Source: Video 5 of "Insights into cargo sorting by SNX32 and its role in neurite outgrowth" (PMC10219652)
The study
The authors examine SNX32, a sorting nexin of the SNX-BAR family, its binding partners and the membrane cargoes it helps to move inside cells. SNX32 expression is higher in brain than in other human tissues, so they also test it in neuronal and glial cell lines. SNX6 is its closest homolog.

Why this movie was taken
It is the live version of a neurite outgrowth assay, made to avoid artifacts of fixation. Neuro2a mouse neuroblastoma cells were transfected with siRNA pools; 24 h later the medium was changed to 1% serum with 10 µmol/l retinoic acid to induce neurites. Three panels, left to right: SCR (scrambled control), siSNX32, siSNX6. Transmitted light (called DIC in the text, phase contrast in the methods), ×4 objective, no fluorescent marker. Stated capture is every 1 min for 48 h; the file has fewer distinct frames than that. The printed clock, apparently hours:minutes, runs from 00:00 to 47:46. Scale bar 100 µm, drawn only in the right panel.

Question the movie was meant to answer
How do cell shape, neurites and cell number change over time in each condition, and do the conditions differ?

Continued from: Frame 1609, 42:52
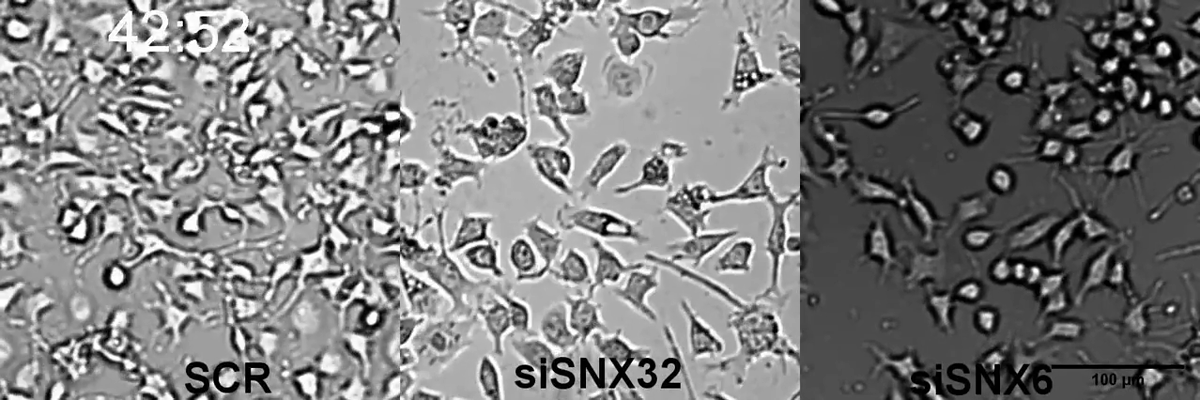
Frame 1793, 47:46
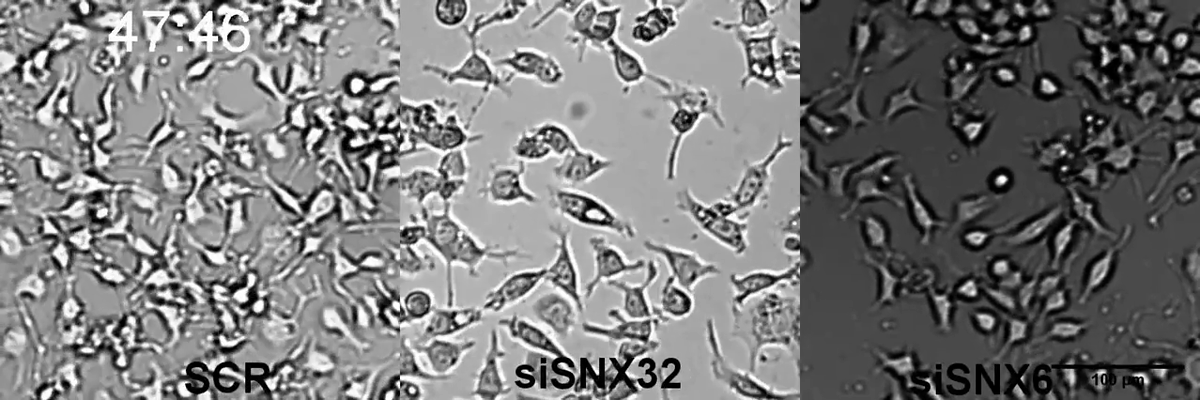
Retinoic acid has still not pushed the cultures to uniform cell-cycle exit at nearly 48 h, and even process-bearing siSNX6 cells divide. A siSNX6 spindle cell with a long process becomes a doublet by 43:40 and two angular, process-bearing cells by 44:28, so a long process need not mark a post-mitotic neuron. Most nearby spheres flatten, supporting mitosis, but one stays round for the whole five hours, too long for ordinary division.

In siSNX32, the straight process is lost by 44:28, so it was not a stable neurite. One cell becomes star-shaped around 46–47 h, and another cell toward the top carries a long process at the end, so depleted cells start extensions but repeatedly lose them. The vacuolated spindle cell survives. Control cells stay crowded and changeable, with clumps of round or granular bodies.

Cell number rises in every condition. A subtler neurite defect after SNX32 loss remains possible, but unequal starting densities mean that this needs per-cell measurement.

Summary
Retinoic acid in low serum pushes Neuro2a cells to leave the cell cycle and extend neurites by remodelling cytoskeleton and adding membrane. SNX-BAR proteins such as SNX32 could supply receptors and adhesion molecules through endosomal sorting, but this unlabelled movie shows only the outcome in cell shape.

In the first hour (00:00–00:52), cells mainly spread, re-adhere and crawl, and control processes lengthen and shorten with adhesion. Divisions are visible from about 01:30 in the control and 02:58 in siSNX32, and by 07:40 in all three conditions. From then on, division and process extension run side by side in every condition. In siSNX32, initially round or flat cells become spindle-shaped and multipolar by 30:58, but individual processes are repeatedly lost, often when their cells round up to divide. Control cells fill most of the open space by about 31 h, although a thick process present from about 22:10 fades by about 33 h. siSNX6 cells form long spindles and thin processes. At 47:46, all populations remain mixed, with polarized cells beside round, dividing or probably dying ones.

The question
Partly. All conditions change from compact toward elongated or branched shapes and gain cells (compare 00:34, 13:02, 30:58 and 47:46). The control fills in most; siSNX32 remains sparser, and siSNX6 starts crowded and gains cells too. Neither knockdown abolishes division or process extension. By eye, siSNX32 processes are mostly short and often lost, with exceptions at 30:58 and 47:46; siSNX6 has more long, thin ones. That fits a modest SNX32 defect but does not establish it, because control processes also come and go. The early siSNX32 jump is a shift of the whole field, so most of its cells can still be matched to the start. Unequal density, migration across the field edges, possible scale differences and one field per condition prevent a firm comparison.

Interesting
1. Process-bearing cells divide in every condition: the control branched cell (06:14–06:58), a multipolar siSNX32 cell (25:22–26:34) and a siSNX6 spindle (42:52–44:28), whose daughters regain processes. Early processes therefore precede cell-cycle exit, and mitosis itself removes many of them. In other work, a treatment raised Neuro2a neurite growth without changing proliferation over 48 h (PMC4534402), so the two can be uncoupled. Confidence is high. Test with a FUCCI cell-cycle reporter, βIII-tubulin staining and lineage tracking.

2. Large vacuole-like inclusions are not special to SNX32 loss. They occur in siSNX32 cells, but also in a control cell that later divides (13:50–21:22) and a siSNX6 cell (from 05:16). A vacuole-laden siSNX32 cell also divides (28:10–28:58), while another stays round for about eight hours before giving two spheres (27:22–35:30). They could be swollen endosomes, macropinosomes or engulfed cells. Any excess after SNX32 depletion is speculative. Test by blinded counts in all conditions with Rab5, Rab7 and LAMP1 markers, dextran uptake and siRNA-resistant SNX32 rescue.

3. Some long links may be adhesive tails rather than neurites: a siSNX32 link stays attached while its partner divides (10:34–11:12), remains after the daughters leave (14:38), then disappears by 20:58. Confidence is moderate for its transience, low for its identity. Test with live microtubule and actin markers, scoring persistence as well as length.

